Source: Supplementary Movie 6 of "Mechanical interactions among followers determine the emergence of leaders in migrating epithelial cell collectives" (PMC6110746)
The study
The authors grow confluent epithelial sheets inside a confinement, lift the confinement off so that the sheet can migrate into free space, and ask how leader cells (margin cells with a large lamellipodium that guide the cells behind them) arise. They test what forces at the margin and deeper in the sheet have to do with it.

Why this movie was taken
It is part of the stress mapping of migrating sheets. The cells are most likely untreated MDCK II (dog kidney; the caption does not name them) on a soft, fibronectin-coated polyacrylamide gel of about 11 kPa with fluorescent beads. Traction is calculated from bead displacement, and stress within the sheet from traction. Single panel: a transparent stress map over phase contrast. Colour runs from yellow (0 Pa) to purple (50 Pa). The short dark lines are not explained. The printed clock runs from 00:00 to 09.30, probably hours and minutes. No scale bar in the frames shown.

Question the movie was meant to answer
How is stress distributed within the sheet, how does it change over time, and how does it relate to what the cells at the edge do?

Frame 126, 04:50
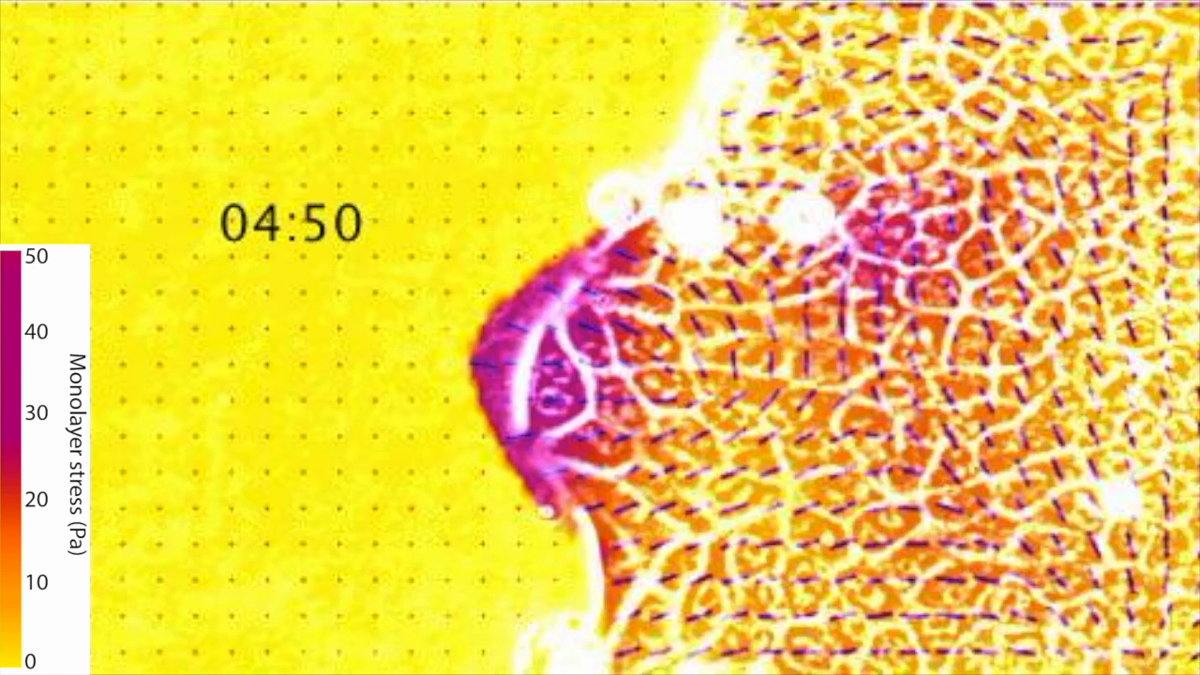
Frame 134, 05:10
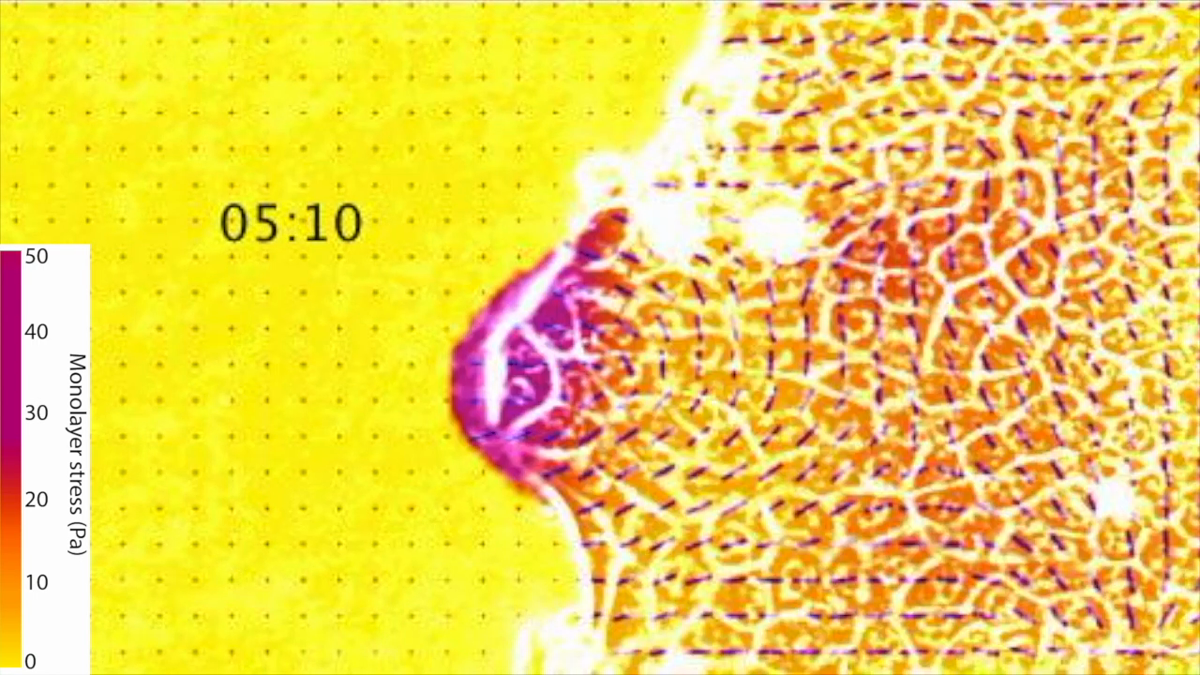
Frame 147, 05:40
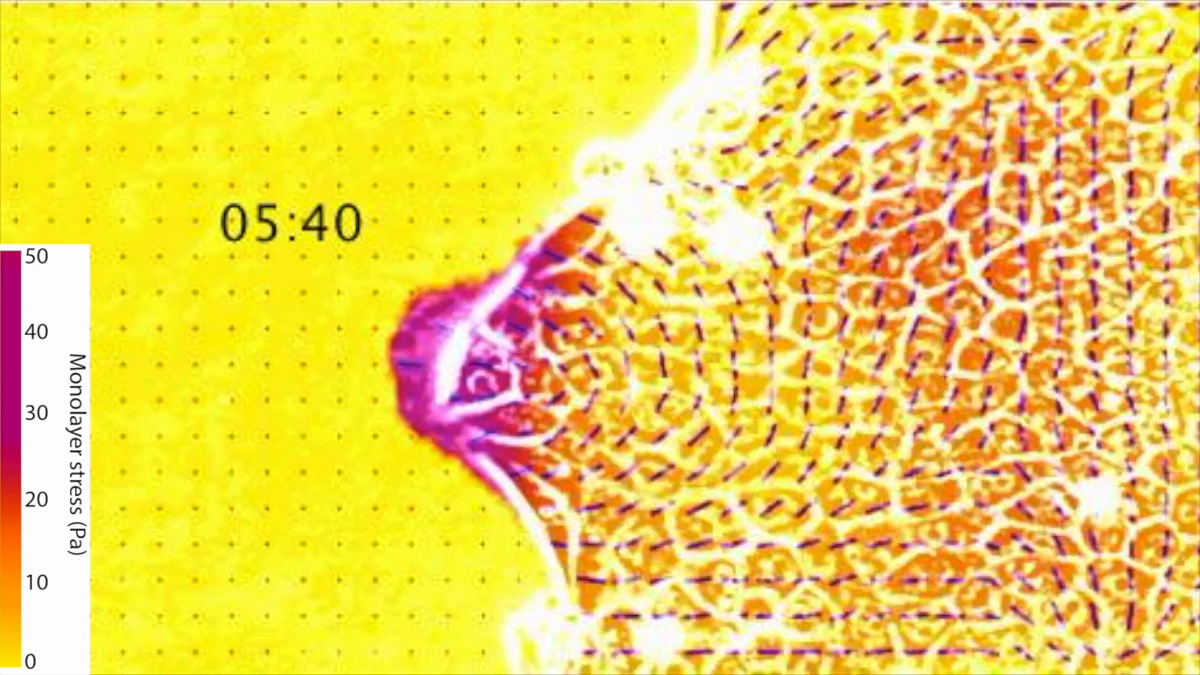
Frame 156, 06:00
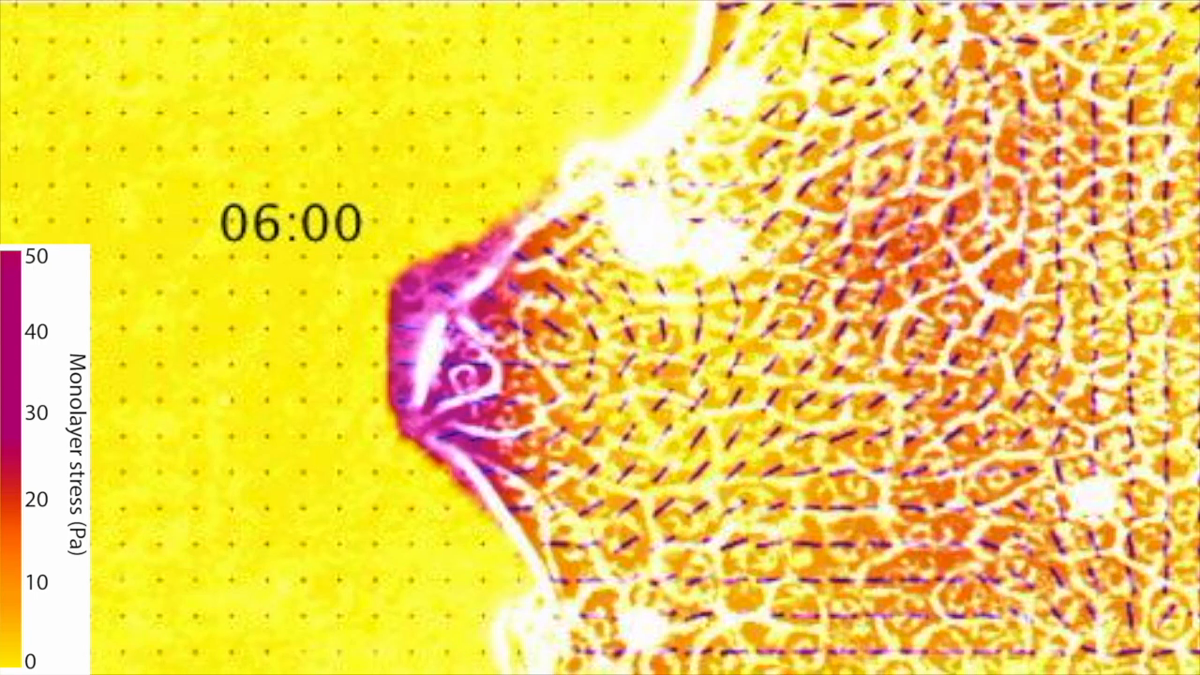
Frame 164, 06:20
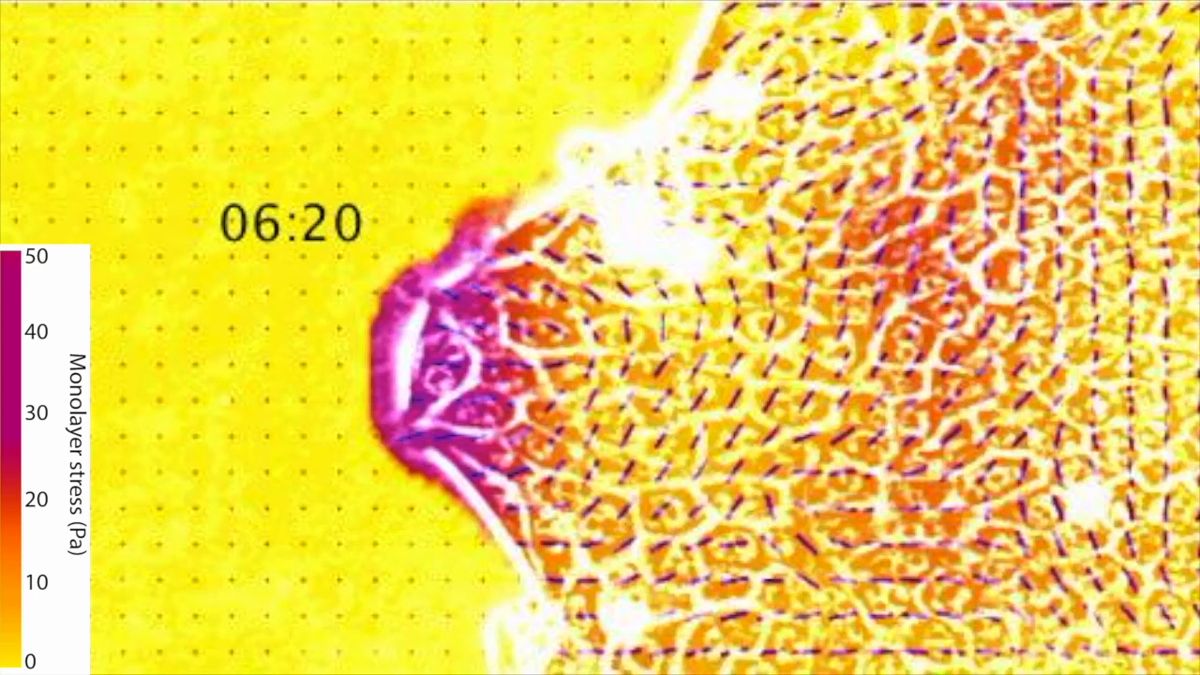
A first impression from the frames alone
Concentric arches of stress axes surround a low-stress core behind the leader, resembling a defect in the stress field. Seen: at 05:10–06:00 the short lines curve in nested arcs around a low-stress region behind the highly loaded leader. Before 04:20 lines there ran mostly toward the edge. The pattern becomes partly oblique by 06:00–06:20. Inference, if the lines are major principal axes: a localised pull has reorganised the sheet into hoop-like tension around a nearly isotropic point, possibly a half-integer nematic defect that travels with the leader. Followers crawling outward could relieve axial tension and leave the transverse component dominant. The notes mention arching but not this topology.

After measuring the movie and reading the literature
Stress lines swing sideways behind a new leader
In the one filmed case, as a cell begins to lead a migrating sheet, the plotted stress lines behind it turn by about 90 degrees into arches around a single point; whether this is real tension in the tissue or a product of the stress calculation cannot be settled from the movie.

This is one leader in one movie, and no other opened movie shows stress axes. The tests that would settle the mechanism (signed second principal stress, the authors' sign and boundary settings, other leaders, no-leader edges) cannot be run on these files.

Seen. Before the leader emerges, the short lines in a fixed patch of followers run toward the free space in 27 of 28 maps. In 29 of 29 maps from 04:50 on they are transverse on average, with a partial relapse at 06:00. The arches are therefore real marks, but they begin earlier than stated and the transverse lines last to the end. A new +1/2 and a new -1/2 are present at 04:40. The +1/2 shifts outward about 215 px within an hour, then stays put until 07:10. Loops of three sizes agree in 15 of 16 maps, although their centres were chosen from the same data and 14 of 78 control loops were also non-zero. Stress in the pocket is about 10 Pa against more than 30 in the leader, and the singular point sits at the pocket's outer end.

The cells themselves are not arched: texture in the patch remains edge-directed while the stress lines are transverse, and the tissue moves outward. Texture coherence is low, and over the wider region stress and texture are simply uncorrelated at that time. Misalignment of stress and cell shape is known in MDCK islands (PMC11059169). What is left as new is its timing with a leader's birth and the half-integer point in the stress axes.

Untested: cause. If the lines are maximum principal axes, which the caption does not say, a localised force in an elastic sheet is enough to make a +1/2. A model driven only by the strong traction patch gives arches if the sheet is pushed inward there, at 2 of 5 times. At 1 of 5 the opposite sign fits; at 2 neither does. The traction arrows point inward, which on the usual reading pulls the sheet outward and predicts high, edge-directed tension behind the patch, the opposite of what is plotted. Either the tractions I left out matter, or the stress calculation does. Borders shape the outer lines but do not readily explain so abrupt a change this far inside.

Fig. 1c plots the low-stress pocket without axes; Figs 2-5 were not opened. Observation confirmed. The half-integer reading holds as geometry; hoop-like tension and relief by crawling followers remain unproven.

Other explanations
(a) Image borders, 8% as sole cause of the core. For: lines lie along the borders throughout (top 3 deg, order 0.89; bottom -2 deg, 0.78; right -87 deg, 0.77) and defects recur near the image corners. Against: order along the right-hand columns decays inward (0.77, 0.73, 0.63, 0.40, then 0.09); the core is over 290 px from every image border; the same borders give no arches before 04:30. PMC3585344 puts most border error in a band of 20% of the edge length. Likely explains the corner defects and outer right-hand lines.
(b) Sign or force-balance problem in the stress step, about 27%. For: the mismatch with the arrows. Against: the 04:20 map fits the ordinary sign; high leader tension is plotted.
(c) Principal stresses nearly equal, so the axes mean little, about 10% for the pocket. For: stress is only about 10 Pa. Against: lines are smooth over tens of lattice points and many maps. The second stress is not plotted, so this is not excluded.
(d) Defect in cell arrangement, under 5%. Against: box texture stays edge-directed (cos2 +0.74 to +0.95, frames 134-151) while stress lines are transverse (-0.70 to -0.90). Caveat: texture coherence is low (0.11-0.19), and over the wider region stress and texture are merely uncorrelated then (-0.12 to +0.18).
(e) Followers crawl outward and relieve axial tension (first reader), about 20%, inside the 40% above. For: velocity arrows point outward at 04:10-05:50, by eye fastest around 04:30-05:00. Against: traction under the first followers is still inward; a slow patch lies behind the leader by 05:40-05:50; divergence not measured.

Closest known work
Nearest: PMC11059169 (opened at keyword passages). MDCK islands with stress microscopy: dynamic domains where the contractile-stress axis departs from the cell axis; 27% of the area is over 45 degrees; half-integer defects are mapped in cell shape. Same: MDCK on gel, stress axis nearly perpendicular to cell axis. Left as new: the timing with leader birth, and a half-integer point in the stress axes rather than in cell shape, in one case.
PMC3585344 (opened at keyword passages): limits and border artefacts of monolayer stress microscopy, with maps of maximum principal orientation; no leader or defect in the passages read.
PMC6110746 (source, opened): same data; stress magnitude only in what I saw.
PMC13691091 (abstract only): cell division follows the principal stress axis.
Searches found no half-integer stress-axis defect behind a leader; they match titles and abstracts only.

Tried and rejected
Reading traction arrows automatically: the first version failed; the second looks right in the patch at frame 134 but gave leftward arrows in part of the patch at 147, which the eye does not see. Full-field models from it (ordinary sign): -0.09 to -0.32 at 113, -0.30 to -0.38 at 121, -0.49 to -0.54 at 134, -0.16 to +0.43 at 147, -0.15 to -0.46 at 156. These disagree with the patch-only model at 113 and 121 and change sign at 147, so they are not used as evidence for either side. Early single-map windings are unsafe (14 of 78 control loops non-zero). Defects after frame 194 are numerous and not interpreted. A leader-front position was computed but not used; front movement is by eye. An earlier statement that the core is over 300 px from every border was wrong: it is about 294 px from the bottom.

